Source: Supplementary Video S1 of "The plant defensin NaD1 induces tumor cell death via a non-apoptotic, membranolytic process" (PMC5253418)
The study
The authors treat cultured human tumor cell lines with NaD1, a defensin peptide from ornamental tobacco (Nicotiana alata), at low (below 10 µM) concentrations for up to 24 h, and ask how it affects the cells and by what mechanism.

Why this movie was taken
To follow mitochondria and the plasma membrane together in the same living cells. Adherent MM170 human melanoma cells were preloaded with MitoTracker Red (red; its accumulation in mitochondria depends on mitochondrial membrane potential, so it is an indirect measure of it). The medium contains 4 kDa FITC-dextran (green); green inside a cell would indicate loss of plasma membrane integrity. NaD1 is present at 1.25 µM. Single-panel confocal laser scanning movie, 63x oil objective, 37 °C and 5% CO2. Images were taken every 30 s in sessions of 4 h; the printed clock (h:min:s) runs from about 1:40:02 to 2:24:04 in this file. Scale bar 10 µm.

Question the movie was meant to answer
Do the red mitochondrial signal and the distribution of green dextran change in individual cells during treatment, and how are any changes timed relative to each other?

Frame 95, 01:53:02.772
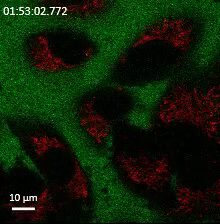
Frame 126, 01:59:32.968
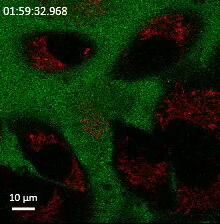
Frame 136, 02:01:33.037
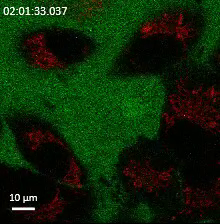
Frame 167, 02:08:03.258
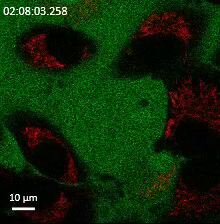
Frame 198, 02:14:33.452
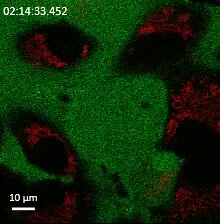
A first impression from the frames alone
Failure passes to an adjacent cell, with retraction less than a minute before flooding. Seen: about two minutes after the central cell floods, the lower neighbour abruptly withdraws its pointed corner facing that cell (between 02:01:03 and 02:01:33) and is flooded by 02:02:03. Inference: the dying cell may release something harmful, or the loss of a pulling partner may tear a weakened membrane at a tense contact. Alternatively, calcium entering through early pores too small for dextran could drive the contraction, so retraction would be the first sign of leakage. Other neighbours of the central cell survive, so contact is not sufficient.

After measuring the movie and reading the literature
Neighbours recoil when a cell bursts; most survive
When a peptide-treated melanoma cell bursts, some adjoining cells slide 1-2 µm away as if released from a pull, but only 1 of its 3 apparent neighbours burst soon after, and that cell's sudden rounding and first leak appear in the same image, so one death causing the next is not shown.

The decisive experiments cannot be run on this file: no control movie, calcium sensor, small dye or myosin block, and 30 s sampling. What follows is one field of about nine cells, three of which flood.

The sequence described is real, but the claimed order is not resolved. The central melanoma cell first admits dextran at 1:59:02. The lower cell loses its pointed corner, about 9 µm, in one step at 2:01:33 and is strongly green by 2:02:03. In the retraction image its deep interior is already brighter by nearly 7 SD in two regions. Rounding and leakage are simultaneous at this sampling; an earlier leak of small ions is untested.

The better-supported feature is recoil. Mitochondria of adjoining cells shift away from a lysing cell beyond anything in 32 overlapping earlier windows: at the central death the lower cell (4.6 px, about 1.9 µm; null maximum 2.1) and the right cell (1.6 px; 0.44), and at the lower death the right cell again (4.0 px; 1.7). That is 3 of 5 death-neighbour pairs; the upper-right and bottom-right cells did not. Release of tension is the natural inference, but it is not tested. Several results weaken it: the lower cell was drifting one to two images before the central leak, a non-touching cell also moved slightly beyond its null, and the right cell's first shift is unremarkable without projection.

Does one death cause the next? The counts speak against it. Only 1 of 3 apparent neighbours of the central cell died, and flooding followed recoil in 1 of 3 pairs; the right cell recoiled twice and survived. A cell about 45 µm away with no visible contact breached within one image of the central one. The left cell later contracted sharply and stayed dark for its remaining 6-8 min, so contraction does not foretell flooding. The cluster of three onsets in 2.5 min has roughly a 1% chance under uniform timing, but this is post hoc on a selected clip and fits a shared trigger equally well.

The source uses the central cell in Fig 3a, stops before the lower cell fails, pools 27 cells in Fig 3b, and shows about 56% MM170 lysis at 6 h at this dose. In what I read it does not discuss neighbours. The nearest opened paper, on NaD1 at higher dose, shows leakage at blebs and variable lysis times. I found no report of neighbour recoil at defensin lysis in 8 searches.

Judgement: independent or field-wide lysis about 65%; mechanical hand-over about 12%. The recoil is an ordinary mechanical effect in a new setting, and spread of death remains undemonstrated.

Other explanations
1. Mechanical hand-over (lost pull tears a weakened membrane), about 12%, lowered after the new test. For: the lower cell recoils most in absolute terms after the central death and then floods. Against: flooding follows recoil in only 1 of 3 pairs; the right cell recoils 4.0 px at the lower death, nearly as far as the lower cell's 4.55, and survives; the lower cell was already drifting before the central leak.

2. Harmful release from the dying cell, about 10%. For: order and adjacency. Against: 2 of 3 apparent neighbours survive; a distant cell dies within one image of the first. Nothing released was imaged.

3. Calcium entry through early pores drives the contraction, about 10%. For: early contraction and calcium- and myosin-dependent remodelling under perfringolysin O; under NaD1, PI marks a point on the bleb first. Against: dextran is already up nearly 7 SD in the retraction image, so no lead is seen at 30 s; the left cell contracts with no dextran entry for 6-8 min. An earlier leak of small ions is untested.

4. Artefact, under 3%: no splice or field jump at the event. Some edge shift may be a flooded thin lamella becoming bright, but mitochondria move too. Slow common drift may contribute to the early part of the motion.

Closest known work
Nearest opened paper: PMC3968744 (passages). NaD1 at 10-20 µM, 5 s imaging: PI and dextran enter at blebs and PC3 cells permeabilize at variable rates. Same peptide and dextran; higher dose, other cell lines. What is left as new is only the recoil of adjoining cells at a lysis event, 3 of 5 pairs in one movie.

PMC6669444 (opened in passages): perfringolysin O causes early contraction; cortical actomyosin structures need pores, calcium and myosin II. Same link of damage to shape; different agent, no neighbour effect seen in the passages.

PMC11947162 (opened in passages): ferroptosis spreads to contacting cells by lipid peroxidation. Same idea of contact spread; there single cells were triggered, here all cells are treated.

PMC4811302 (opened in passages): human beta-defensin 3, bleb-associated permeabilisation.

Search results only: PMC3210454 (pneumolysin shape change), PMC10366990 (tissue recoil on laser cutting), PMC2857883 (ATP-dependent calcium waves).

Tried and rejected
Retraction clearly before leak: not supported; same image.

Retraction predicts flooding: not supported; 1 of 2 sharply retracting cells.

Recoil leads to death: 1 of 3 pairs; the right cell recoils twice and survives.

My own earlier claim that the lower cell starts moving exactly when the central cell breaches: narrowed. It was drifting 1-2 images earlier, within or just above its previous range.

My own earlier claim that only the lower cell's mitochondria recoil: corrected. With motion projected away from the dying cell, the right cell exceeds its null at both deaths. Projection was chosen after seeing the unprojected result, and the null windows overlap (8 are non-overlapping).

Drift or splice: rejected.

Upper-right nuclear ROI rising to 25 then falling to 17: set aside as probable edge overlap, not proved. Lower-cell edge trace after f136 is invalid once the cell floods and was not used.

